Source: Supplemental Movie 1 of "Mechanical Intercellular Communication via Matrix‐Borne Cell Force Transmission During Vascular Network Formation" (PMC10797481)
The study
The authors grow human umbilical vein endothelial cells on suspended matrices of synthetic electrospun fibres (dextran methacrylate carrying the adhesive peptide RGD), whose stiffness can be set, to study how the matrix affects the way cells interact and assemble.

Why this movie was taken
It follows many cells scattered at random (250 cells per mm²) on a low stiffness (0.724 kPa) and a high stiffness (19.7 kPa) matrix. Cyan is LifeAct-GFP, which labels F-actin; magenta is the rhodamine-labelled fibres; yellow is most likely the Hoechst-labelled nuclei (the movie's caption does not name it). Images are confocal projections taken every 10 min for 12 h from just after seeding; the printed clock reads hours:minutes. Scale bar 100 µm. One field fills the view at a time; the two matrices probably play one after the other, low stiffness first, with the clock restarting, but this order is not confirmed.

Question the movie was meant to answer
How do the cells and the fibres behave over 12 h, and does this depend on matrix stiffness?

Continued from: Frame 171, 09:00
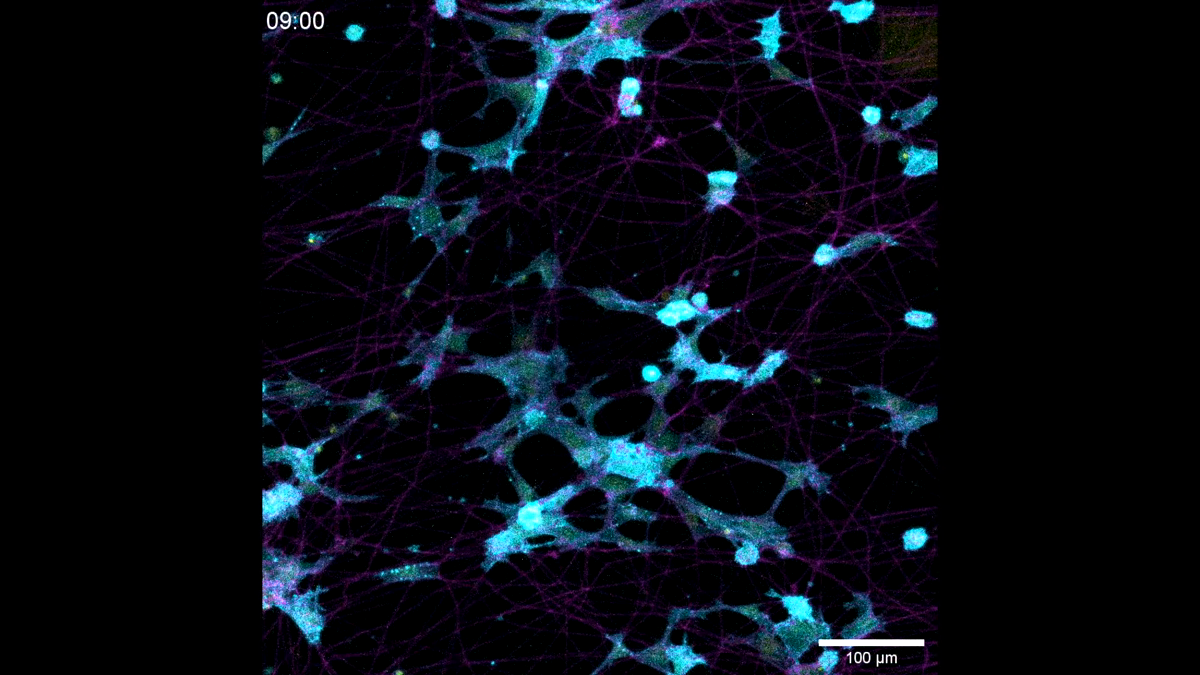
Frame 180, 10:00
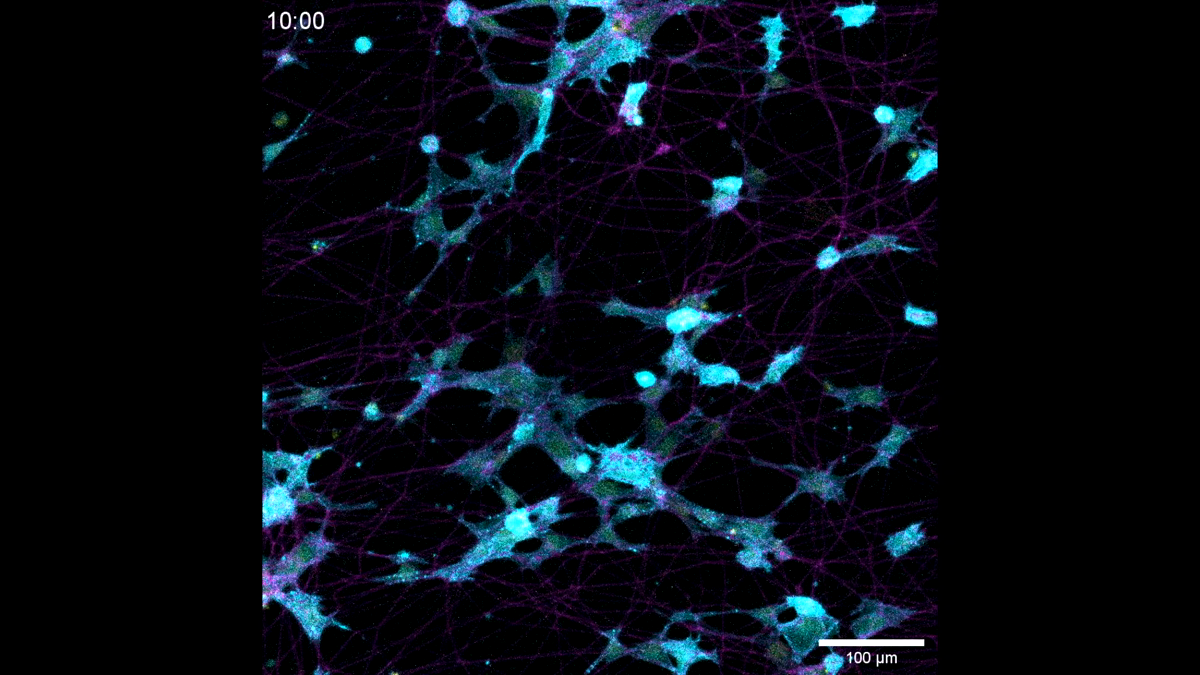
The endothelial cells are exchanging connections again, and this time the main cluster loosens at its core. By 09:30 a strand closing the large opening on one flank lets go, leaving a tapering tail, and by 10:00 the same cell is held to the cluster by only a thin second arm. On the other flank, the arm from the bright cell below the former star draws back by about 09:40, opening one side of a long-lived ring. If load is shared among many anchors, that does not prevent single links from failing. Beside the former star, a spread cell rounds into a dense F-actin body within ten minutes at 09:50; retraction is likely, and entry into mitosis is possible.

Freed and outer cells spread the network outward. Cluster cells lengthen along fibres to join a spiky neighbour, then a small elongated cell by about 09:40. A pair beyond the broken strand separates, then one member reaches back toward its partner by 10:00. The spiky upper group now bridges to the upper chain, while its round end cell loses its chain-side link. Another long-rounded cell sprouts spikes by 09:40, but the one beside the row still does not.

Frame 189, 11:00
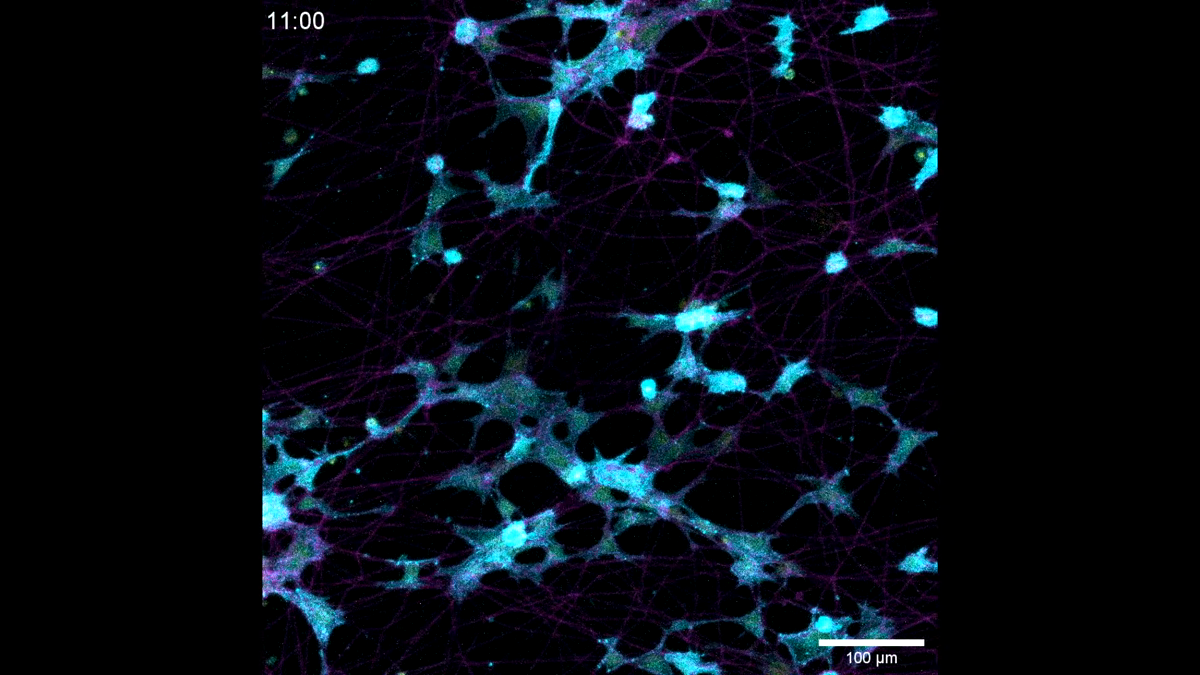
The endothelial cells are linking the main cluster to the group at the field's edge while shedding other contacts, so the soft-matrix network is still exchanging partners. The edge group sends an F-actin-rich arm along the fibres toward a small round cell, and by 11:00 a continuous strand runs past it to the cluster. Beyond the opposite flank, two separated cells reconnect, but one loses its spiky neighbour. The spiky upper group breaks apart: one cell compacts by 10:40 and a long tail is gone by 11:00.

The cluster's outer end cell rounds between 10:10 and 10:30, then re-spreads by 11:00, probably a brief contraction cycle. The cell that rounded at 09:50 merges back against the former star without visible daughters, making mitosis less likely. A rhodamine-rich compact cell regrows arms, another sign that gathered fibres do not block spreading. The unresponsive cell beside the row becomes lobed at 10:40 but stays compact, possibly blebbing.

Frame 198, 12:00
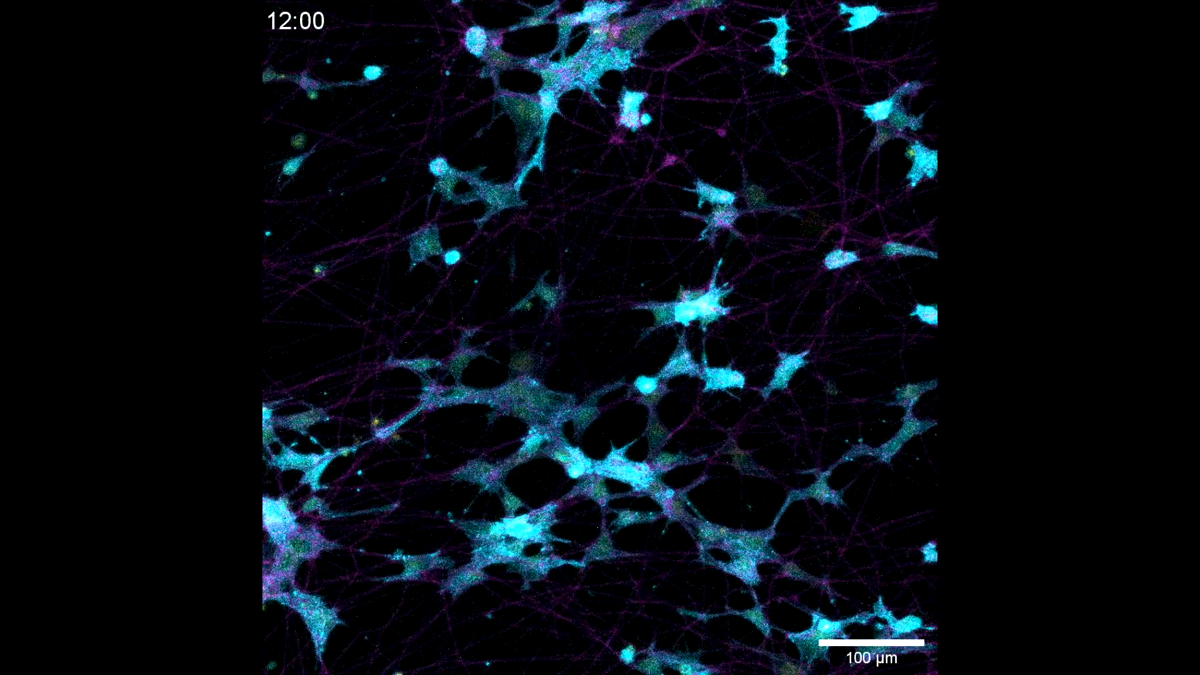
The endothelial cells end this 12 h sequence by drawing the main cluster and its neighbours into wider contact, while still dropping weaker links. On the outer flank, a cell's F-actin-rich tail fuses with the cluster's end cell by about 11:40, and by 12:00 a continuous strand runs on to the edge pair. The end cell also reaches down to the lower group, whose opposite arm breaks and rounds up. The strand to the edge group holds, its small round cell flattening into it, probably as it spreads along the loaded fibres.

The cell below the row's bright neighbour sends or receives a thin process by 11:40. The round cell beside the row stays compact but is reached by a row cell and by a faint arch from the cluster, so a cell can be incorporated without spreading itself. Above, a spread cell swaps one neighbour for another.

The network is connected yet still dynamic; LifeAct cannot show whether junctions have matured.

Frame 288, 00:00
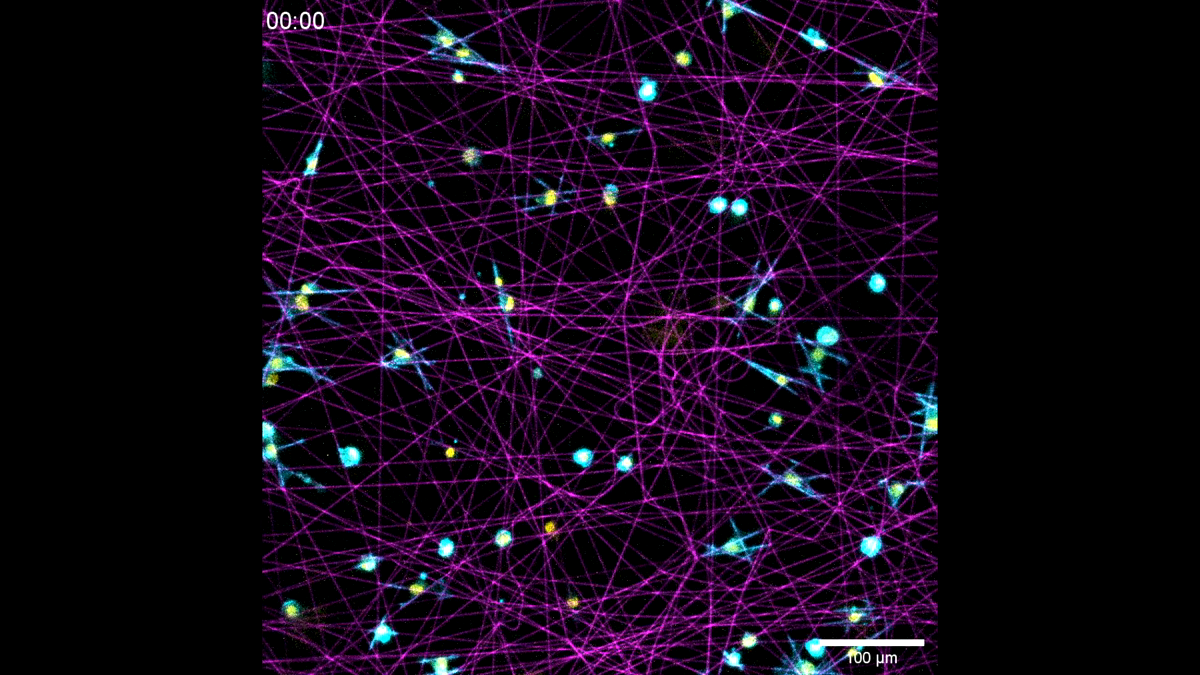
A fresh population of endothelial cells is at the start of attachment, now on the high-stiffness matrix, so the missing network reflects a new sample, not a collapse.

The cells sit mostly alone or in small groups. Many are round, while others already extend thin, straight F-actin-rich spikes in several directions, probably along RGD-bearing fibres. Early adhesion therefore does not need a soft matrix. Several compact bodies with nuclear signal show little LifeAct, perhaps weak expressers or dying cells.

The fibres run straight past even the spiky cells, without gathering at them. The soft mesh also began mostly straight, and both fields start with a similar area of cells, so this is a comparable baseline and not yet evidence of resistance. The looped fibres near the middle lie away from spread cells and are probably slack from fabrication. If stiff fibres resist myosin-driven pulling, cells should now spread without reeling in the mesh or being carried together.

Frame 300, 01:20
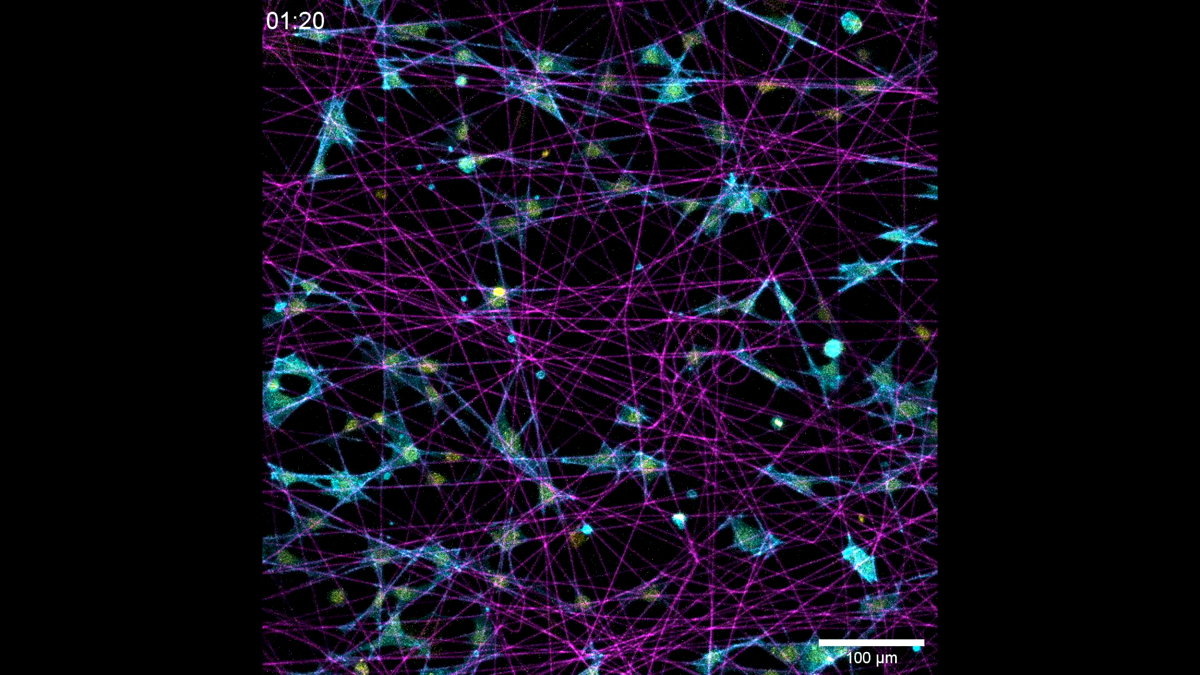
The endothelial cells spread on the stiff mesh about as fast as on the soft one, but the fibres do not follow. Many more cells have settled by 00:10, and a touching round pair bursts into F-actin spikes in that same interval. The area the cells cover roughly triples to a peak near 00:40 and has lost less than a tenth by 01:20. From about 00:40, LifeAct fills thin sheets between many spikes, so cells are bridging gaps between fibres.

The fibres stay straight, even beside spread cells. Apart from small shifts shared by the whole field, they keep their relative positions to about 1 µm, whereas soft fibres moved unevenly by about 10 µm in half an hour. No collective drift or broad rhodamine gathering appears, so the matrix is resisting the pull.

The cells still contract: one cell stretched to over 100 µm at 00:20 shortens sharply by 00:40 without visibly reeling in the mesh, perhaps by releasing its ends. At one edge, cells enclose an opening that narrows into a thick-rimmed ring by 01:20. Fibres where neighbours form a curved arc shift by about 4 µm while the cells spread, so slight local bending does occur. Several neighbours already touch or share fibres, but LifeAct cannot establish junctions.

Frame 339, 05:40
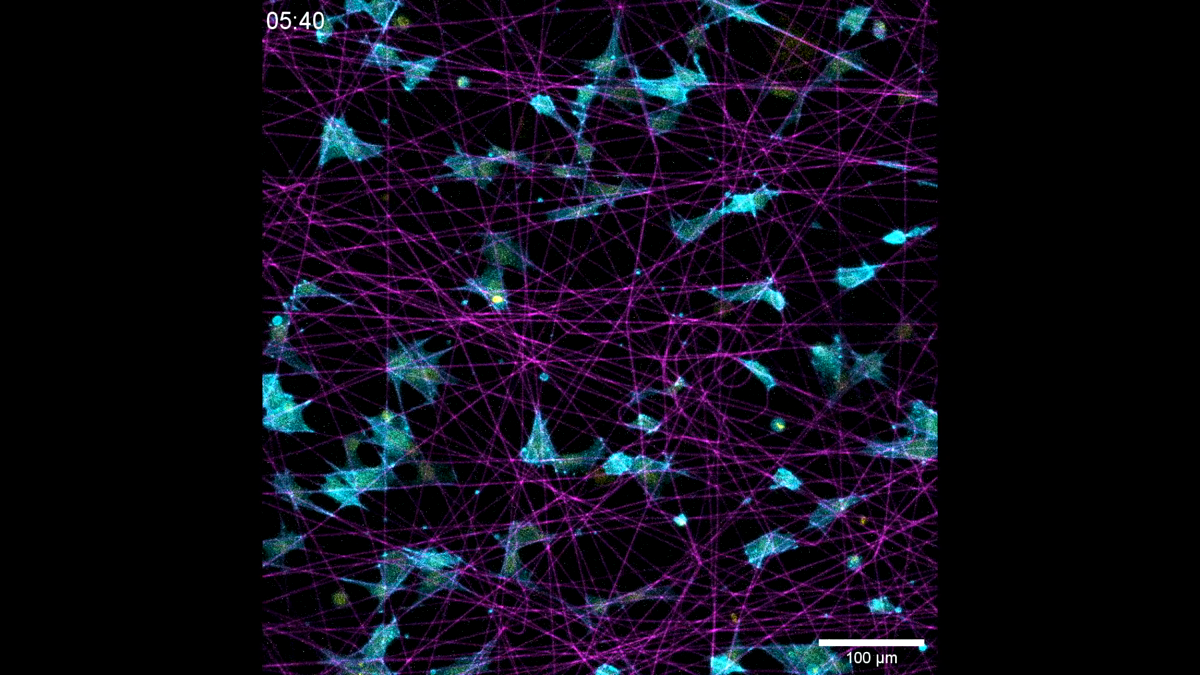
The endothelial cells are pulling themselves together on the stiff mesh without pulling the mesh in, so contraction mainly reshapes cells. Many long spikes shorten and cells become compact, F-actin-rich polygons: the area they cover falls by about a quarter between 01:20 and 03:50, then levels off. The fibre crossings and slack loops stay put meanwhile, mostly to within about 1-2 µm. The soft-matrix cells shrank over the same hours, so reeled-in fibres are not required for compaction, although they may promote it there.

The edge ring closes gradually into a solid mass, while the nearby elongated strand shortens against its neighbours by 03:20. This is more likely local contraction and cell overlap than matrix transport.

Rounding is often reversible: a cell below the middle rounds by 02:00 and re-spreads by 05:00, and a long-rounded cell spreads by 02:40. Its lower neighbour rounds, then suddenly dims by 03:50-04:00 to a small body, possibly after dying. Other cells extend along taut fibres, but groups remain small and scattered, probably because stiff fibres bring few cells together.

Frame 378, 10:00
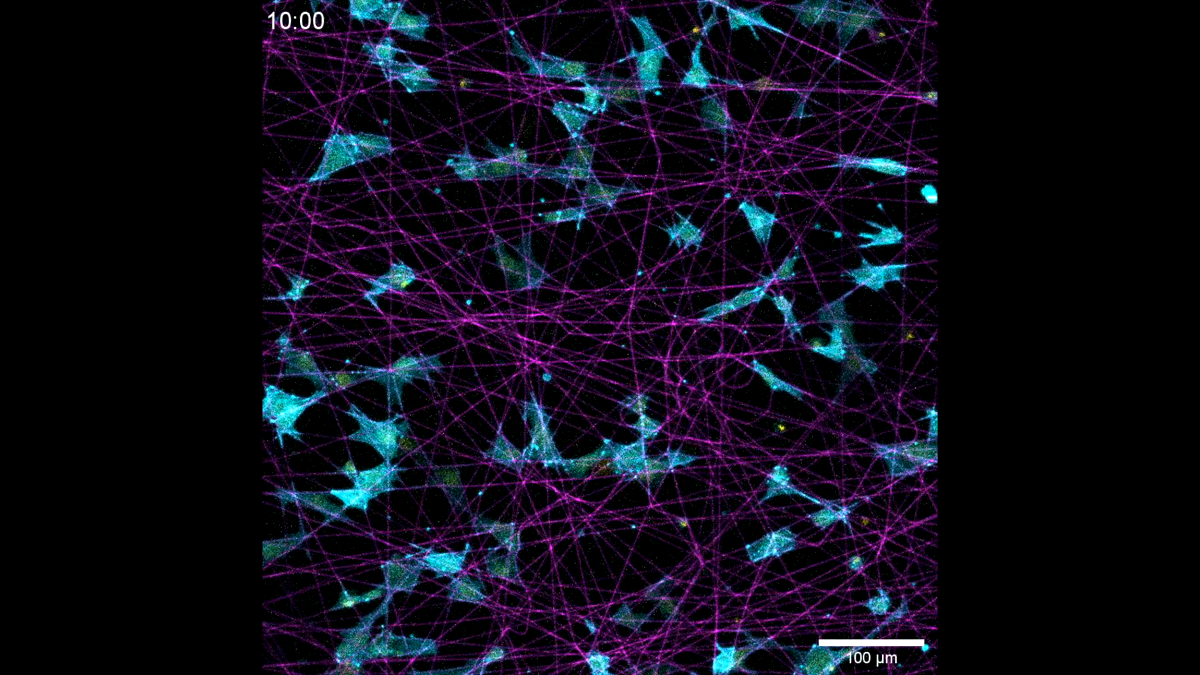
The endothelial cells are now trading neighbours mainly by migrating along the stiff fibres, because the mesh does not carry them together. The fibre crossings and slack loops still hold their places as cells move past. In one short chain, a third cell emerges by 06:20 and reaches away along fibres. A thin tether still joins it to its bright neighbour at 08:30 but is gone by 09:10, and by 10:00 it has travelled roughly 70 µm to meet another pair. The two cells left behind also part, one becoming a compact star.

The bright cluster near the upper edge likewise opens by 07:00 and separates into elongated cells, so the cells' own traction probably outcompetes adhesion between them. A migrating cell carries a bright nuclear body nearly 100 µm, perhaps attached or engulfed debris.

Links also form: new members extend a row of linked cells. Two persistently compact cells abruptly lose most of their LifeAct signal, one between 06:10 and 06:40 and the other between 09:10 and 09:20, each leaving a small nuclear remnant and suggesting death.

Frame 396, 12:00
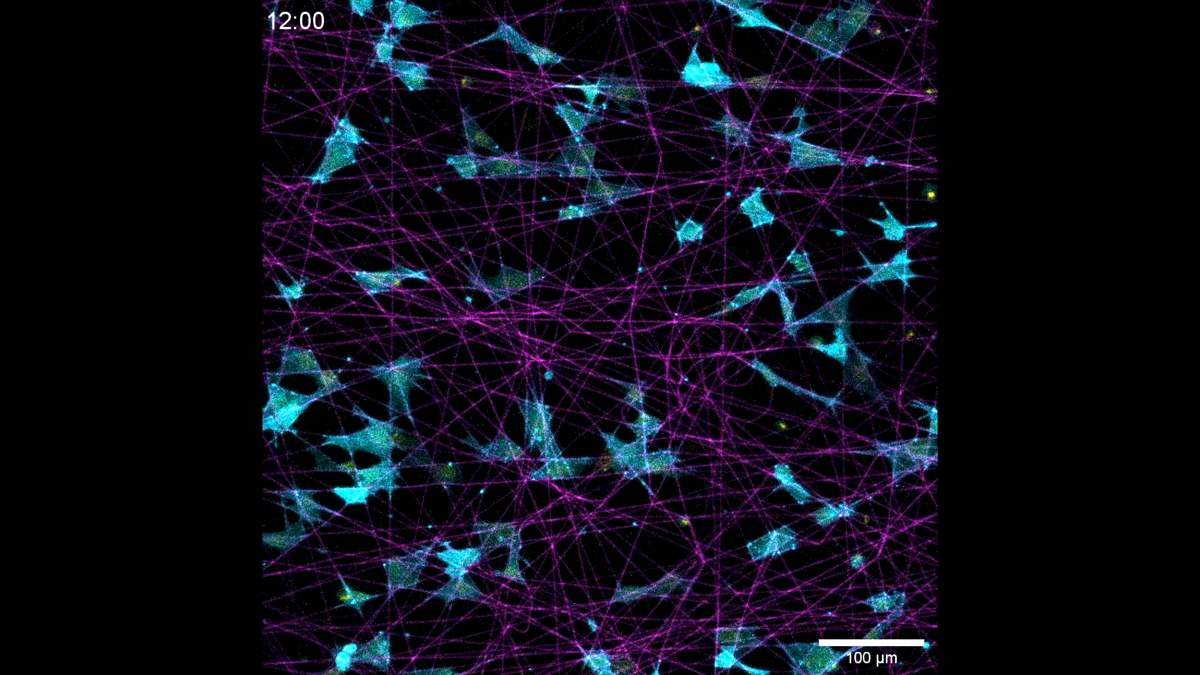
The endothelial cells end 12 h on the stiff mesh as mobile, scattered groups, still crawling and swapping partners while the matrix stays in place. The elongated cell near one edge fans out an F-actin-rich front, moves its body roughly 60 µm and reaches a small neighbour, while its narrowing rear leaves beads, probably membrane left by retraction. The fibre crossings and slack loops persist, so it is pulling itself along rather than reeling fibres in.

Contacts remain reversible. The branched trio loses its upper member by about 11:00, while its lower cell meets a process from a dim spread neighbour. Near the upper edge, two elongated cells contract into one dense mass by 11:00, and a cell that compacted at 10:20 regrows long arms by 12:00. A round cell abruptly loses LifeAct by 11:40, leaving nuclear signal, probably after lysis.

In these two fields, softness favours matrix-carried assembly and stiffness favours individual migration; LifeAct cannot show whether junctions differ.

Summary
Endothelial cells grip RGD on the fibres and pull, probably with actin and myosin. Whether the matrix yields decides if that pull moves fibres or mostly the cells.

On both meshes the cells spread within about 40 minutes, shrank by about 30% until roughly 04:00-05:00, then spread again; what differed was the fibres. On the soft mesh, fibres converged on cells by 00:20. By 00:50 fibres and cells drifted together, and still-round cells moved with the fibres beside them, so the mesh probably carried them. By 02:50 cells had packed into dense, rhodamine-rich clusters joined by F-actin-rich strands framing rounded openings. From about 03:50 to 12:00 the network kept remodelling: links broke, rounded cells re-spread and separate groups joined, while the main cluster persisted.

On the stiff mesh, fibres kept their relative positions to about 1-2 µm in each interval, apart from a few local bends of several micrometres. From about 06:20, cells crawled along fibres, met and parted, and a few probably died. At 12:00 they formed mostly small, scattered groups. LifeAct cannot show whether any contacts were true junctions.

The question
The movie answers clearly for these two fields, but there is only one field per stiffness. On the soft mesh, cells gather fibres and assemble into multicellular, cord-like networks: by 12:00 rhodamine is nearly six times denser under cells than between them (1.6 times at the start), and the largest connected group holds more than half of the cell area. On the stiff mesh the rhodamine ratio stays near 1.6 and the largest group holds about a tenth. Compare soft 00:00, 02:50 and 09:00 with stiff 00:00 and 12:00. Starting cell area was nearly equal, though cell positions could still contribute. Contraction occurs on both, so softness probably promotes assembly by letting force move fibres and neighbours. The study's patterned-pair movie agrees: a soft pair comes together with gathered fibres while a stiff pair stays apart. Earlier work on similar fibres found less network formation and less VE-cadherin at contacts on stiffer matrices (PMC6327038). The movie does not measure force.

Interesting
1. Still-round cells moved about 15-20 µm with the neighbouring soft fibres by 00:50. The matrix may recruit cells that are not themselves migrating. I am fairly confident: small whole-field shifts do occur, but they cannot explain why the two sides of the field moved differently. Add passive RGD-coated beads and inhibit myosin with blebbistatin.

2. Compaction followed by re-spreading occurs on both meshes, even in rhodamine-rich groups (soft, 06:40–09:00; stiff, 02:00–05:00). In the study's single-cell movie, a lone cell on soft fibres also compacts for hours and then re-spreads, so neighbours are not required. The cause is unknown; contractile cycles or adhesion turnover are guesses. Image a RhoA activity sensor, paxillin and a death dye together.

3. The soft main cluster lasted while its links repeatedly broke and re-formed (03:50–12:00). Shared anchors may make the network robust to losing single links. I am confident about the turnover, but the mechanism is a guess. Cut single strands with a laser and measure recoil and repair, with VE-cadherin labelled to identify junctions.

